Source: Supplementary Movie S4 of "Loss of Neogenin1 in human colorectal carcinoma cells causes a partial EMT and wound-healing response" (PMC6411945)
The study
The authors use siRNA to knock down the receptor NEO1 in Caco-2 cells, a human colorectal cancer line that forms epithelial islands, and examine cell junctions, cytoskeleton, cell movement and gene expression.

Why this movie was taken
It is part of the live analysis of microtubule growth. Cells were transfected with Neo1 siRNA and a plasmid encoding human EB1-GFP, and imaged 24 h later. EB1 binds the growing plus ends of microtubules, where it appears as moving comet-like spots; the single grey channel is EB1-GFP. Confocal microscope, 63x oil objective, one panel, one image every 2 s; the printed clock (min:s) runs from 00:00 to 01:58 over 60 frames. There is no scale bar. A separate movie shows cells given control siRNA. The paper does not say what the dark areas within the fluorescence are.

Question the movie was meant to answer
How do EB1 comets move in cells treated with Neo1 siRNA (speed, track length and duration), for comparison with control cells?

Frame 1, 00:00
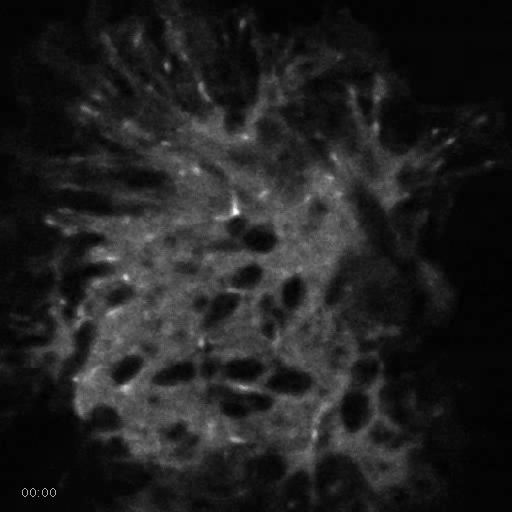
This Caco-2 cell is adding tubulin to the plus ends of its microtubules, and EB1-GFP marks the ends that are growing. EB1 recognises the nucleotide state of freshly added tubulin and lets go as the lattice behind matures, so each growing end carries a short comet that fades when growth pauses or switches to shrinkage. EB1 molecules exchange rapidly between these ends and a soluble pool. The movie asks how fast, how far and for how long ends grow after Neo1 siRNA; any effect of the knockdown can be judged only against the control cells, and this frame cannot show how much NEO1 remains.

Much of the EB1-GFP here is diffuse in the cytoplasm, probably the soluble pool, which lowers comet contrast. Brighter spots and short streaks stand out within it. Many lie in the finger-like strands of cytoplasm radiating to the cell edge, often aligned with them, as expected if microtubules run outward there. Others lie in the interior, some squeezed between rounded dark areas. Those areas exclude EB1-GFP and could be vacuoles, lipid droplets or other organelles, or places where the cell leaves the focal plane. Which spots are truly growing ends, and which way they grow, only movement will tell.

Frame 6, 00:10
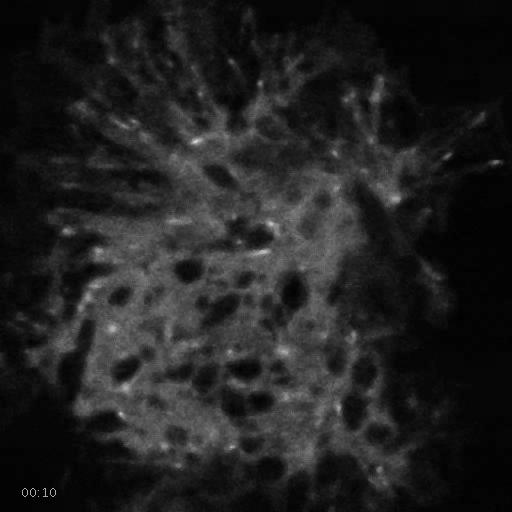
Microtubules keep growing in this Neo1 siRNA-treated cell, and movement now identifies some spots as growing ends. In one of the strands radiating to the edge, a comet can be followed step by step toward the tip, with a second one behind it. Plus ends therefore face outward there, as expected if microtubules run from the interior to the periphery. In the cell body, another spot moves into the narrow cytoplasm between two dark areas and is then lost. The brightest interior spot is gone by the next image; it could have stopped growing, left the focal plane or moved too far to match at 2 s sampling, so such losses are not clear catastrophes.

The dark areas are not fixed. Two rounded ones deepen over several images while others shrink, yet the cell outline barely changes. That suits mobile vacuoles or organelles, or cell surface shifting relative to the focal plane. Speeds still need many tracks and the control cells.

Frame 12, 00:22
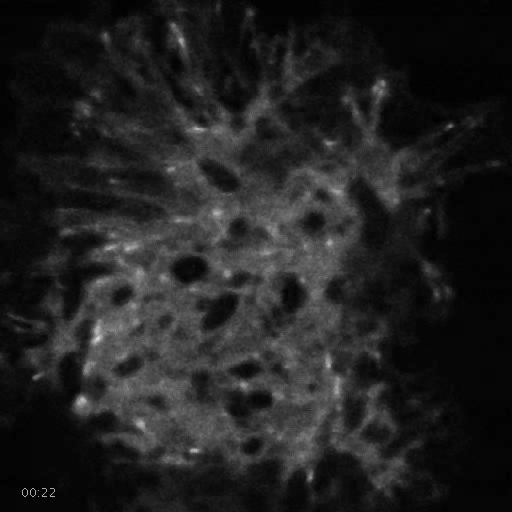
The cell keeps its microtubule array growing by continual replacement: most comets present 12 s ago are gone, and others have appeared throughout the cytoplasm. Comets in the peripheral strands still lie along their length, including an elongated pair near the tip of one upper strand. By contrast, EB1-GFP streaks near the straight margins of the cell body now lie parallel to the edge. These microtubules probably bend along the cortex or run beside it rather than ending against it, though their growth direction is unclear at this sampling.

The tip of one forked strand stays bright throughout. A comet enters this strand by 00:14, climbs it in steps that shorten after the first, and is just below the tip at 00:20. Growing ends therefore do arrive here, and successive arrivals probably help keep the tip bright; thicker cytoplasm may add to it.

The dark areas keep changing independently. One deepens in the upper interior while its neighbour fades, and several lower ones fade as others persist. Independent, opposite changes argue against a uniform focus shift, but do not identify these areas.

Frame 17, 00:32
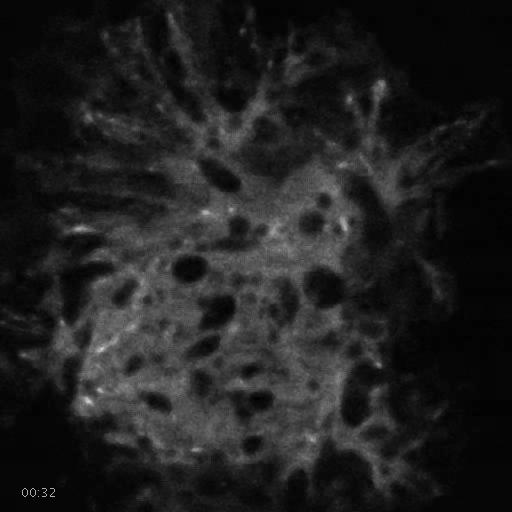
The cell is now sending growing microtubule ends from its interior to the left margin of the cell body. One EB1-GFP comet can be followed there for about 6 s, advancing in similar steps along a nearly straight, oblique path, which suggests steady tubulin addition without a detectable pause. At 00:32 a streak trails behind it on the same line, probably a second end following a neighbouring microtubule. Ends in the strands behave differently. In one on the left, a comet moves outward until 00:30 and then hardly advances by 00:32, and in one at the upper right another covers much less ground per image after 00:22. Growth probably slows near these tips, although a strand tilting out of focus would shorten the visible steps. In Drosophila S2 cells, ends also grow more slowly at the periphery than in the interior (PMC4583408). The forked strand tip is still bright.

The dark areas change more than the outline. One at the right of the cell body enlarges severalfold, mostly in the last 4 s, while its neighbour breaks up and fades; another appears and deepens below the central one. Objects crossing the focal plane could explain this, but vacuole swelling or fusion, or membrane lifting from the optical section, remains possible.

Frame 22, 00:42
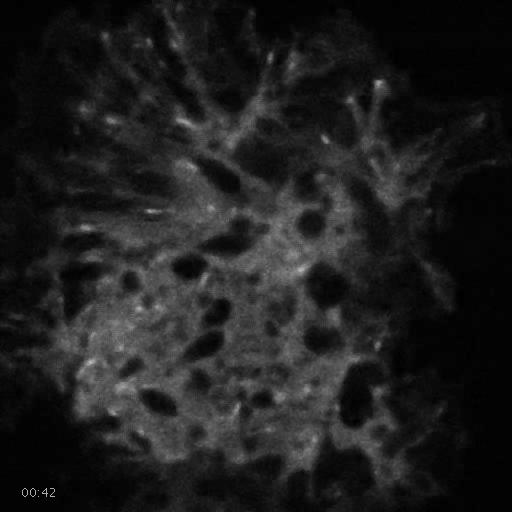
The cell is still extending microtubules outward. On the left, an EB1-GFP comet leaves the cell body at 00:40 and lies further toward the periphery at 00:42, drawn out along its path. Other short streaks align with the upper strands, consistent with a radial array there, though most cannot be linked between images.

At the lower-left margin, EB1-GFP streaks run along the edge from about 00:34 to 00:38, are brightest at the corner at 00:36, and have largely faded by 00:40. Ends that approached this margin obliquely may turn and grow along the cortex, but neighbouring microtubules growing in turn would look the same. Their loss could be catastrophe or departure from focus.

The dark areas change more slowly than the comets. One below the large right-hand area deepens progressively over about 8 s, and the elongated upper one broadens, while others lower in the cell fade. Gradual, opposite changes again favour local rearrangement, whether of vacuoles, organelles or membrane, over a focus drift of the whole cell.

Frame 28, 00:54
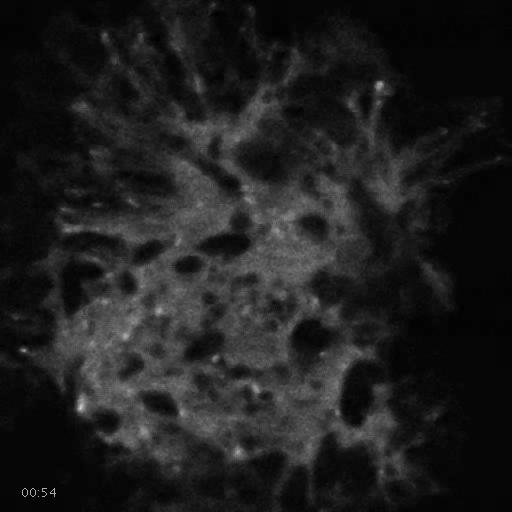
The cell is again growing microtubules from its interior toward the lower-left margin, close to the oblique route used around 00:32. An EB1-GFP comet there at 00:48 becomes a drawn-out streak further toward the margin at 00:50, then a longer, fainter line at 00:52. Several ends may be following neighbouring or bundled microtubules, since one comet should stay short. EB1-GFP is bright at the margin's corner at 00:54, possibly an arriving end, but the link is uncertain.

A growing end also climbs the forked strand. Its comet is at the base at 00:46 and close below the bright tip at 00:54, and each step is shorter than the one before, the last about a quarter of the first. This shows directly that ends are delivered to this tip and supports growth slowing on approach, though a strand rising out of focus would also shorten the steps.

The upper of two central dark areas shrinks away over about 10 s, while a new elongated one deepens near the left strands. On the right, one fades as the one below it enlarges. Vacuoles or organelles passing through focus, or local membrane displacement, still fit; EB1-GFP alone cannot distinguish them.

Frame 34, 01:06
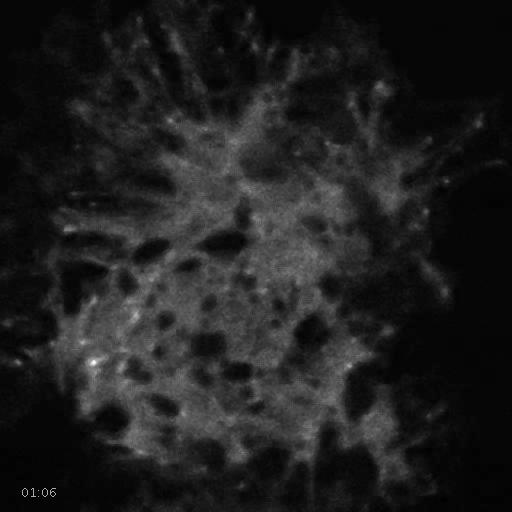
The cell is sending growing microtubule ends through a narrow bridge of cytoplasm between two dark areas in its left interior. An EB1-GFP comet passes through the bridge at 00:54 to 00:56. A second occupies it at 01:02, becomes a streak on its lower-left side at 01:04, and is followed at 01:06 by fainter signal further along that line. Repeated use suggests that neighbouring or bundled microtubules share this passage, with the dark structures probably limiting where they can run. The route leads toward the lower-left margin, where EB1-GFP spots are now concentrated, but they cannot be securely linked to these comets.

EB1-GFP at the forked strand tip is dimmer and more diffuse by 01:06, and no clear comet has climbed that strand since the one that neared the tip at 00:54. A lapse in arriving ends fits this, although focus could contribute.

A dark area at the lower-left corner of the cell body enlarges and deepens from about 01:00, so EB1-GFP-containing cytoplasm is disappearing from the optical section beside that margin. Small interior dark areas become more distinct as one in the upper right fades, while the two bridge-flanking areas largely persist.

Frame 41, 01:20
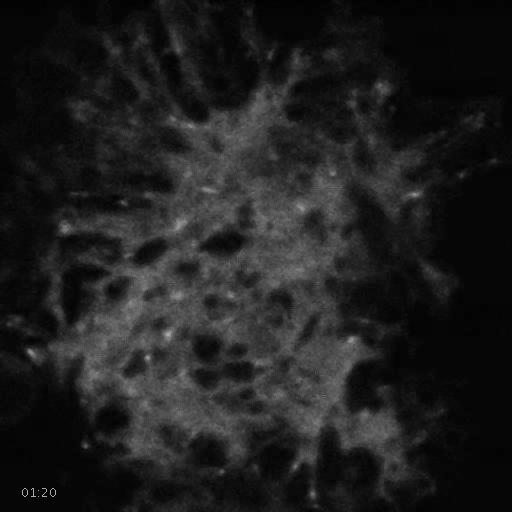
The cell is growing microtubules from its upper interior toward the left periphery along a second clear route. An EB1-GFP comet is followed from 01:16 to 01:20, moving leftward in similar steps and staying short, as expected of one end adding tubulin steadily. Just above it, at the base of the upper-left strands, another advances outward from 01:08 to 01:12, and a streak lies further along that line at 01:18 to 01:20. Successive ends using one route again suggest neighbouring or bundled microtubules. In a long strand on the right, a comet moves outward from 01:06 to 01:16 but covers less ground in the later images, again slowing toward the tip. EB1-GFP at the lower-left margin is weaker by 01:20. Fewer ends may be arriving, but the enlarged dark area at that corner now occupies part of the space where they were seen.

The large dark area at the right of the cell body narrows progressively to a slit, while EB1-GFP-containing cytoplasm fills the space. Nearby, a small dark area appears beside the central pair by 01:16. A vacuole shrinking or leaving focus, or membrane settling back into the optical section, could explain the narrowing; a whole-cell focus shift alone fits poorly.

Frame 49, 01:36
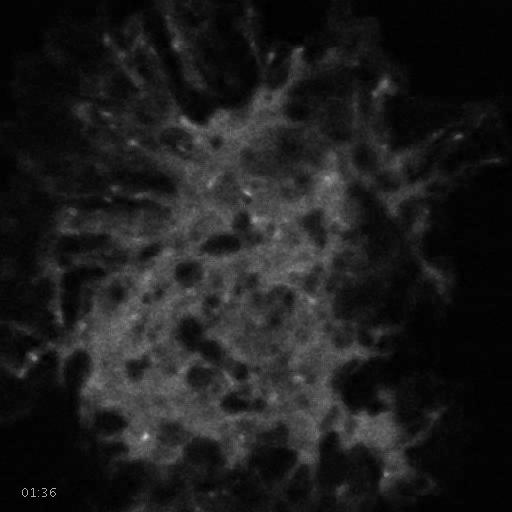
The cell keeps growing microtubules in its left interior, and EB1-GFP appears once more at the left margin above the lower-left corner. A bright interior patch at 01:26 shifts slightly toward the corner over the next two images. At 01:30 a separate streak lights up along the margin for a single image. It is too far ahead of the patch to be the same ends in 2 s, so it is probably another end or ends running along the cortex. A drawn-out streak occupies the familiar oblique route at 01:34, but little remains at 01:36. Repeated use again suggests neighbouring or bundled microtubules, with irregular arrivals. A separate cluster of streaks brightens in the right interior from 01:22 to 01:28, then disperses; because individual ends cannot be linked, whether growth stopped there is unknown.

The central dark areas rearrange from a compact group into an oblique chain, mostly between 01:22 and 01:28, and then largely hold that pattern. Two come into contact but keep a visible waist, so this shows alignment rather than proven fusion. One above them becomes rounder and darker, another toward the left strands shrinks, and the right-hand slit closes. Mobile vacuoles or organelles would fit the rearrangement, although movement through focus remains possible.

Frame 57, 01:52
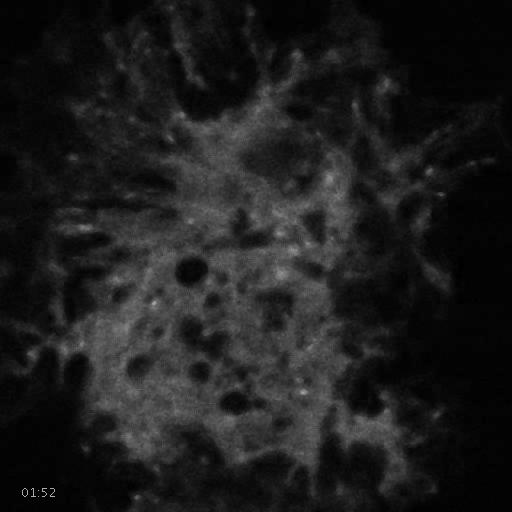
The cell continues to grow microtubules through its left interior, where EB1-GFP repeatedly labels an oblique path beside and below the upper rounded dark area. Streaks line up there at 01:42, a compact comet is present at 01:44, and several spots or streaks follow at 01:50. These are probably successive ends on neighbouring microtubules, but they move too far between images to link securely. The bright spot near the lower-left margin is gone by 01:38 and no sustained signal replaces it, so few ends are now seen there. A long streak in the central interior at 01:42 is also gone 2 s later.

The upper rounded dark area deepens mainly by 01:44, then keeps its size, while a lower one rounds up. The upper one occupies almost exactly the place where a dark area enlarged by 00:20 and then shrank over about a minute. It therefore looks like one anchored structure that repeatedly enters and leaves the optical section, or swells and shrinks, rather than a vacuole being carried sideways. Its smooth, round outline suits a vacuole, but membrane lifting locally from the section could look the same. The oblique chain breaks up at its lower end from about 01:44, while its upper two members remain in contact, so the alignment has not led to fusion of the whole chain.

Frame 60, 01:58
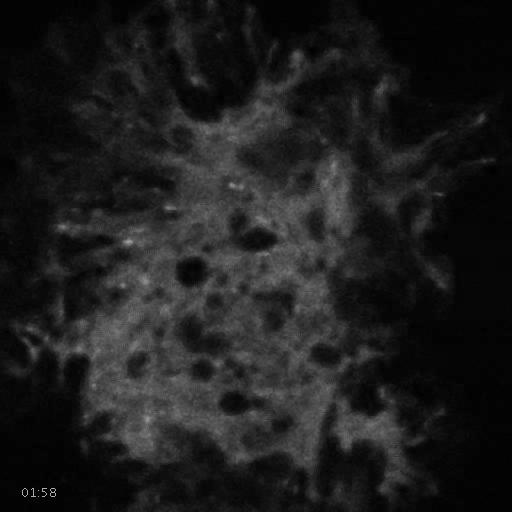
The cell is still delivering growing microtubule ends to its periphery as the movie closes. In the upper of two long strands on the right, an EB1-GFP spot lies partway along at 01:54, and at 01:56 a spot is near the tip. The gap between them is several times the usual comet step in this strand, so they are probably two different ends, with the first lost from view. The one near the tip advances only a little by 01:58, as expected if growth slows there. On the left, short comets at 01:58 are spaced from the upper interior toward the left strands, close to the route used around 01:20, so that path probably still carries successive ends. A long streak in the left interior at 01:54 is gone 2 s later.

A new dark area appears at the right edge of the cell body at 01:54 and broadens through 01:58, while the upper central one deepens into a lens shape. The large round one and the paired ones persist, so local vacuole or membrane movement again fits better than whole-cell defocus. Whether Neo1 siRNA altered growth still requires measured tracks and control cells.

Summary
This Caco-2 cell continually renews its microtubules by adding tubulin at plus ends. EB1-GFP binds each end while it grows and leaves as the lattice matures, so comets brighten, move and vanish over a mostly diffuse EB1-GFP background, probably the soluble pool. Growth continued from 00:00 to 01:58. In the peripheral strands nearly all trackable comets moved outward, so plus ends face the edge there, and several slowed as they neared the strand tips (00:20, 00:32, 00:54, 01:16). In the body, ends repeatedly took an oblique route toward the lower-left margin (about 00:32, 00:48–00:54 and 01:34), others crossed a narrow cytoplasmic bridge (00:54–01:06), and another path led to the left strands (01:16–01:20, probably again at 01:58). Signal at the lower-left margin came in irregular flashes and was mostly weaker after about 01:10. Meanwhile the EB1-excluding areas appeared, shrank and rearranged within seconds. The broad outline changed little, but EB1-GFP fell by roughly a quarter in the upper strands and only about 4% in the cell body, so thinning, withdrawal or focus loss at the periphery is likelier than bleaching alone.

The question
The movie answers it partly. After Neo1 siRNA, microtubules still grow along fairly straight paths. The clearest comets can be followed for about 8–16 s in the strands and about 6 s in the crowded body; these are minimum durations, because focus loss, crowding, diffuse EB1-GFP and 2 s sampling can cut tracks short. Speed depends on place: one body comet (00:26–00:32) took steps about twice as long as typical strand comets, whose steps then shortened near the tips. Without a scale bar, I cannot give speed or length in micrometres. In the companion control movie, pooled comet steps were slightly shorter, about 6.5 against 7.4 pixels per image, if the magnification is the same. That agrees in direction with the authors' caption, which reports faster comets after knockdown, but one cell of each kind, with different shapes, cannot establish it. Many calibrated tracks, compared region by region, are needed.

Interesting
First, ends slow as they approach strand tips. The end climbing the forked strand from 00:46 to 00:54 shortened every step, and comets in three other strands also slowed. I am fairly confident of the shortening, less so of the cause: resistance at the tip, regional control of growth, or a strand tilting out of focus. Drosophila S2 cells also show slower growth at the periphery, attributed partly to actin flow (PMC4583408). Fast z-stacks with labelled actin would test this. It matters for the knockdown, because sampling more strand than body would bias the mean speed.

Second, ends reuse the same routes. Microtubule bundles or cortical capture sites could guide them. I am confident of the reuse, less so of the cause. Imaging EB1 with labelled tubulin and a cortical capture protein such as CLASP, at shorter intervals, would test this.

Third, some dark areas open and close in place: one enlarged by 00:20, shrank until about 01:18 and enlarged again by 01:44 with almost no sideways movement, while others rearranged and two touched without clear fusion (01:36). They could be vacuoles or other organelles moving through focus, or membrane leaving it. The control cell also has a round dark area that shrinks in place, so such behaviour does not require knockdown. Fast z-stacks with membrane, endolysosomal and lipid-droplet dyes would identify them.

